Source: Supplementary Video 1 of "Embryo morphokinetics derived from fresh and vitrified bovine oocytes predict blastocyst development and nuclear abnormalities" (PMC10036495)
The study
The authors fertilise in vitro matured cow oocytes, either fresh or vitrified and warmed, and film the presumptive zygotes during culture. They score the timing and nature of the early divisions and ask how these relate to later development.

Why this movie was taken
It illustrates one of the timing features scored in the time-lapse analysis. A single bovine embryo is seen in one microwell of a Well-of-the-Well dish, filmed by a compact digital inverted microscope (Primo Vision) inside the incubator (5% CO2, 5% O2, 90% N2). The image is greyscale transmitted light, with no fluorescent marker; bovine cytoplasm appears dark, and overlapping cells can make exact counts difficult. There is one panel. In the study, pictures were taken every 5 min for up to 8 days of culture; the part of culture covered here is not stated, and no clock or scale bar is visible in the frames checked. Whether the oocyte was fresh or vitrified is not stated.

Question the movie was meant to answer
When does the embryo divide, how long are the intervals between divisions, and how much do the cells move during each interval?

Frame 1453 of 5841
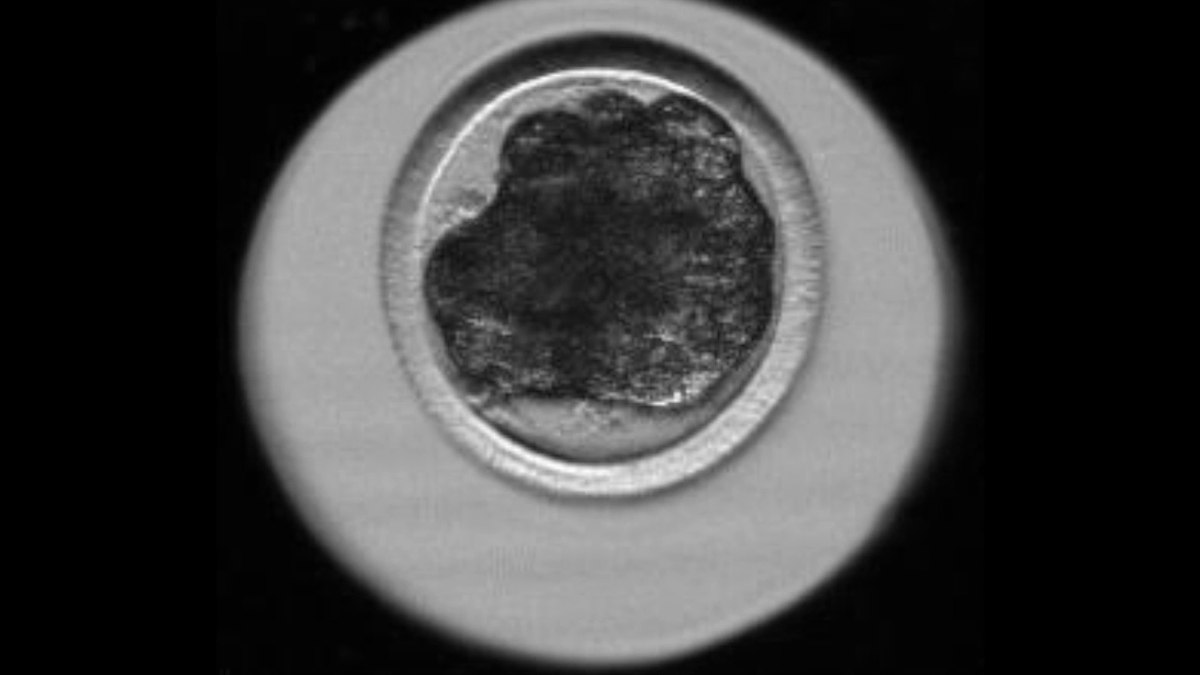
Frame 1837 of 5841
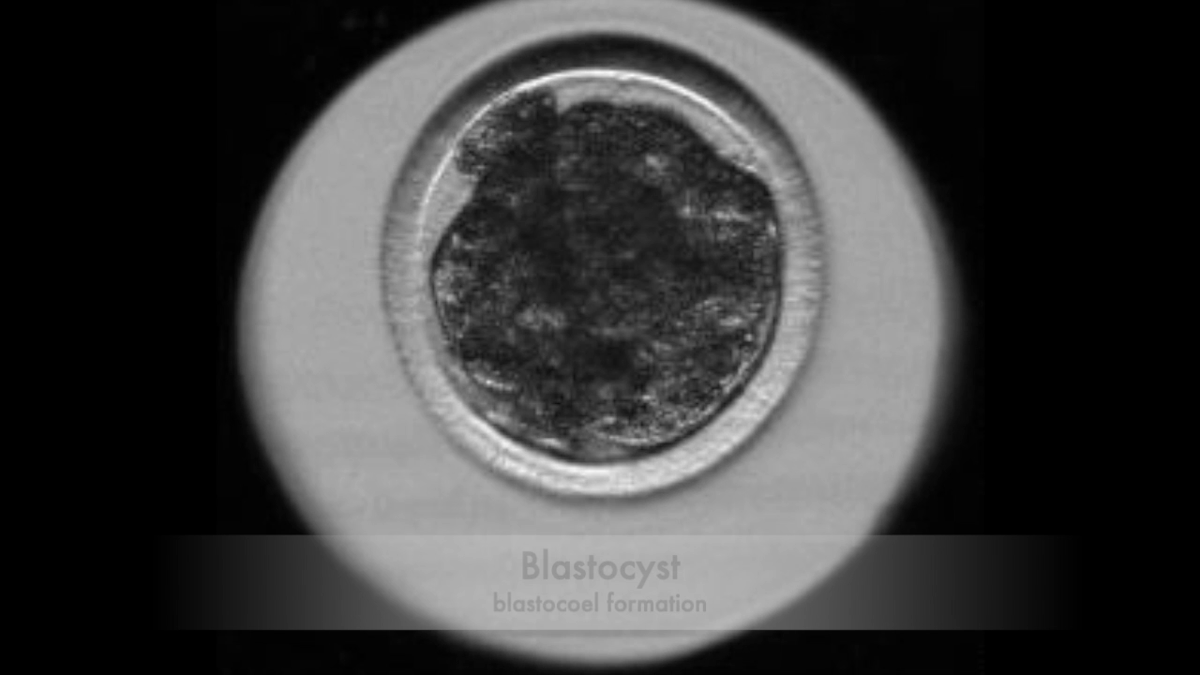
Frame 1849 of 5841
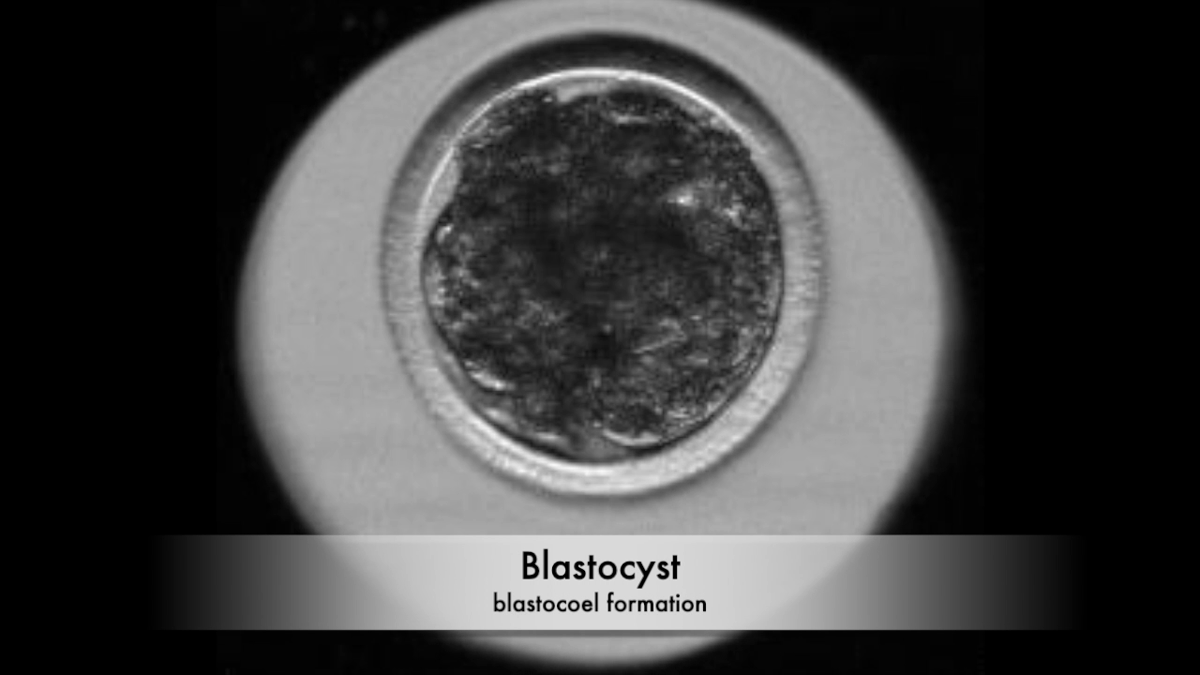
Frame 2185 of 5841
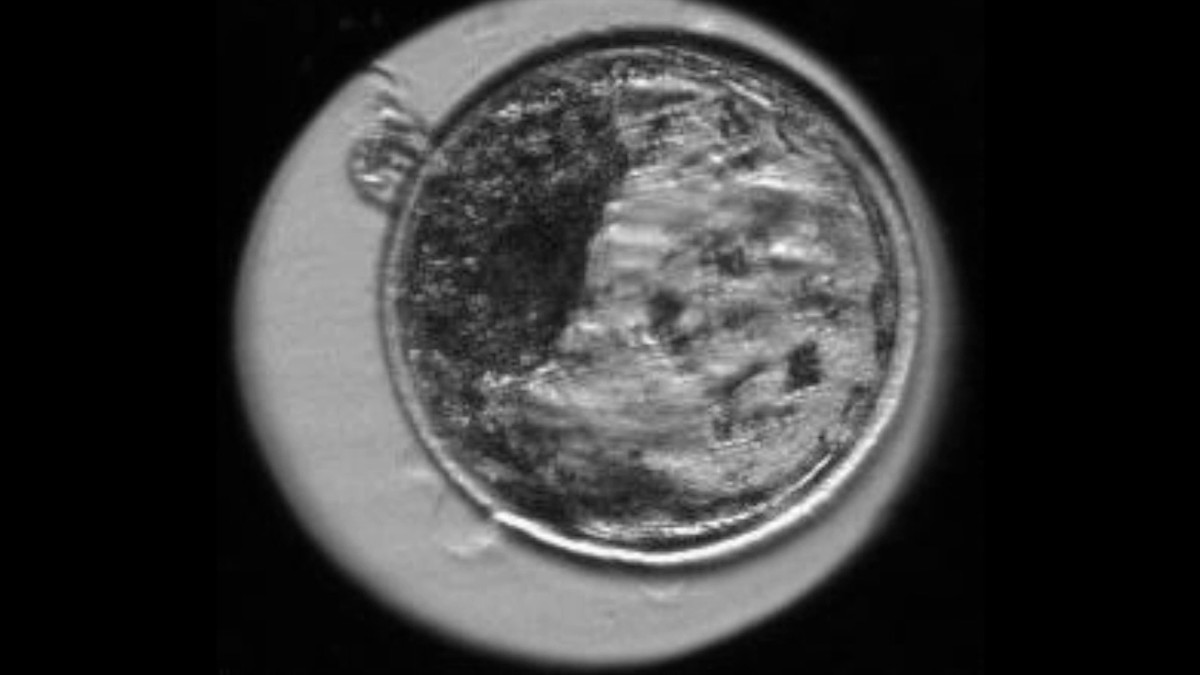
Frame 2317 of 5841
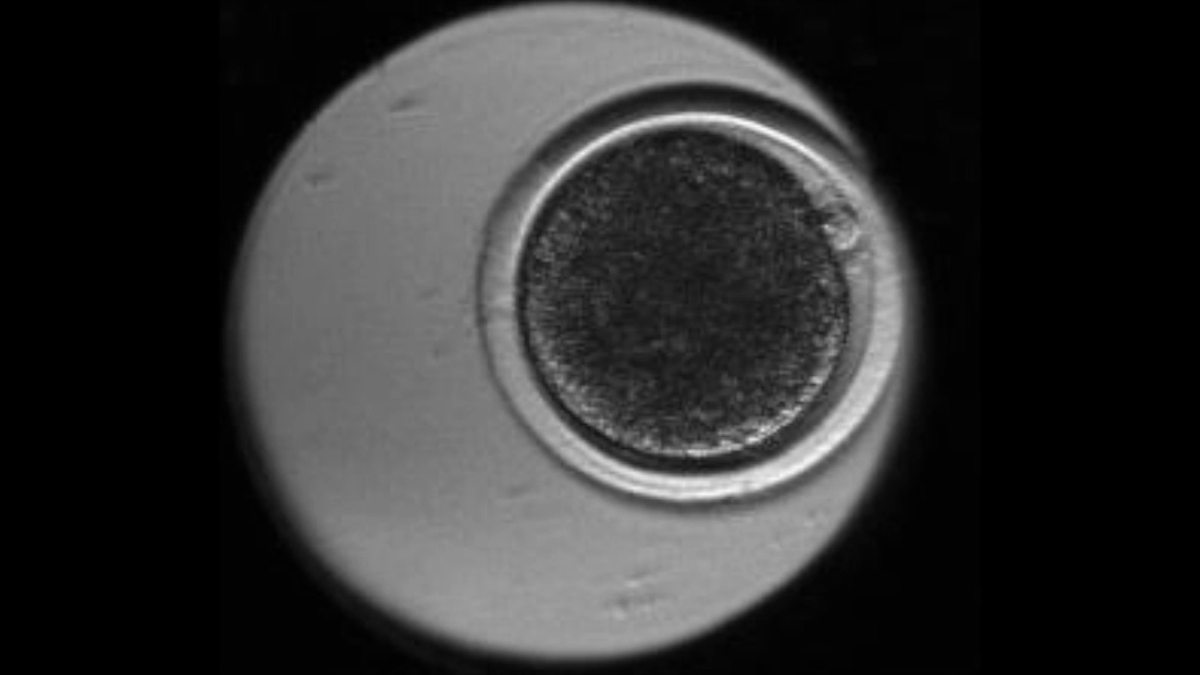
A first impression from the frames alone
The excluded cluster, the later dense inner mass and a lobed body outside the zona occupy roughly the same sector. Seen: a granular cluster lies between the compacting mass and the zona at 1667-1837 and blends into the margin at 1849. From 2000 the dense mass lies mainly on that side. By 2167 a lobed body, part granular and part ring-like, sits outside the zona in nearly the same sector, and its shape differs at 2185. The notes treat the lost cluster and the outside body separately. Inference: expansion may have squeezed excluded cell material through a weak point in the zona, so the outside body could be the cluster's remains. Alternatively, cells near the inner cell mass pushed through there, or the match is chance. The notes suggest the embryo rotated, which weakens the link unless the cluster stayed pinned to the zona.

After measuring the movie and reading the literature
Cow blastocyst herniates through its shell near excluded cells
In one cow blastocyst, a lobed blob outside the shell sits on a gap in the shell that, after correcting for rotation, lies just beside, not under, the spot where excluded cells had been, so ordinary early herniation explains it better than expelled leftovers, although the cells' origin could not be tested.

The test that would settle this, labelling the excluded cells, cannot be run on a movie. What follows concerns position and timing in one embryo.

As a cow blastocyst swells, its shell (the zona) thins, and cells can bulge through before true hatching. The first reader saw that a clump left out of compaction, the later inner cell mass and a lobed body outside the zona share roughly one sector, and asked whether the body is the clump squeezed out.

The parts are real. The clump stays pinned to one stretch of zona in 20 of 20 kept frames from 1651 to 1841, then flattens into the margin. Zona texture shows almost no rotation until 2031: 21 of 24 steps are within half a degree, though direct comparison with the earliest frames fails after 1981-2001.

After 2031 the zona turns by roughly 70 degrees. In the step 2081-2091, four of four landmarks fit one turn of 30-37 degrees. The image-sector match at 2167 is therefore partly accidental. The lobed body is not the smooth bleb that appears at the clump's lower edge. It sits where the zona kinks at 2061, shows a gap at 2081 and is open at 2091, and it stays there in 11 of 11 kept frames. Corrected, that gap lies about 10-14 degrees beyond the clump's upper edge: close, but not under it.

Some measurements disagree. The dark inner mass turned only about 20 degrees while the zona turned about 70, and the interior shifted only 12 degrees at 2081-2091. Bleb spacing also changed by about 10 degrees. Either the inner mass slid relative to the zona, or the embryo tilted, or the turn is overestimated. The inner-mass part of the match was therefore not fixed: at 2001 its centre was about 60 degrees from the future gap.

In one frame there are three smooth blebs besides the lobed body; one maps to the clump's edge and two elsewhere. Sticking debris is unlikely for the lobed body, because of the gap, the strand across the zona and the shared turn, but its first emergence was hidden near the image border.

The best reading is early herniation, probably of trophectoderm. The tissue identity and the cause are inferred. The clump may have been re-incorporated, hidden out of plane or partly expelled; the movie cannot say which.

The second movie has no blastocyst. I found nothing on this in the source text searched, three figures or both supplements; Figures 1 and 2 were not viewed. Trophectoderm projections and hatching near the inner cell mass, and hidden extruded cells in bovine blastocysts, are in print. Only the neighbouring position in one embryo is left.

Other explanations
1. Cluster remains squeezed out (the first reader's main idea), about 18%. For: cluster pinned to the zona, gap 10-14 deg beyond its edge, 1 of 3 smooth blebs at its other edge, no separate cluster seen in that sector at the 2061 shrinkage. Against: the gap is not under the cluster; 2 of 3 smooth blebs are elsewhere; the cluster had blended in more than 200 frames before; continuity is never seen.
2. Excluded cells stayed hidden against the zona or were re-incorporated, unrelated to the body. Compatible with the best reading. A dark body against the zona at about 175-185 deg at 2061 could be such remains.
3. ICM cells herniate, about 8%. For: the ICM edge adjoins the gap by 2091-2171. Against: no stream of dark cells into the neck is seen. The dark-mass angle was about 60 deg from the gap's zona position at 2001, so the three-way match with the ICM was not fixed from the start.
4. Debris drifting in and sticking, about 5%. Against: gap, strand and shared turn. For: small free particles do drift at 1921-1971, and the site lay near the well edge and image border before 2091, so first emergence was not seen directly.
5. Raw image-sector coincidence: partly true, since the zona turned about 70 deg between 2031 and 2171.

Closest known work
Nearest opened: PMC7015891 (passages), mouse hatching sites relative to the ICM (0-30 deg 30.6%, 30-60 deg 43.8%). It describes small trophectoderm projections penetrating the zona as a known pattern and cites Gonzales 1996 (bovine, equine and human projections) and Negron-Perez and Hansen 2017 (bovine hatching about equally at either pole); those two were not opened. Same: projections, hernia. Differs: no excluded cluster.
PMC7813684 (passages): more than 42% of expanded bovine blastocysts hide extruded cells or fragments inside the zona. Same: excluded cells vanish from view on expansion. Differs: no exit through the zona.
PMC5383253 (passages): mouse 8-shaped hatching, near the ICM in 59/74.
PMC10310642 (passages): human arrested cells stay in the zona after hatching.
Left as new: only that, in one embryo, the gap opened about 10-14 deg beyond the edge of a former excluded cluster; a cause is untested.

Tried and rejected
Automatic bleb detection: dominated near 240-300 deg by the well edge and image border, so bleb angles were read by eye from polar images. Texture correlation after 2031 is mostly weak (z about 3-10; 2041-2071 steps unusable, one giving -70.5 deg), so landmark spacing was used. Interior-profile rotation disagrees in size (-12 against -30 to -37 deg at 2081-2091; +16.5 then -18 at 2051-2071) and is reported as counter-evidence. A +25 deg turn at 2081-2091, making the large bleb the lobed body, was rejected: it leaves the other blebs unmatched and ignores the gap already visible at about 261 deg. One script gave a wrong 2061 kink angle from a panel-offset error, re-read from a check. Thresholded gap width was contaminated by bright zona and not used. My first draft said five or more bleb sites; only 3 smooth blebs plus the lobed body are secure in a single frame, so the claim was narrowed.

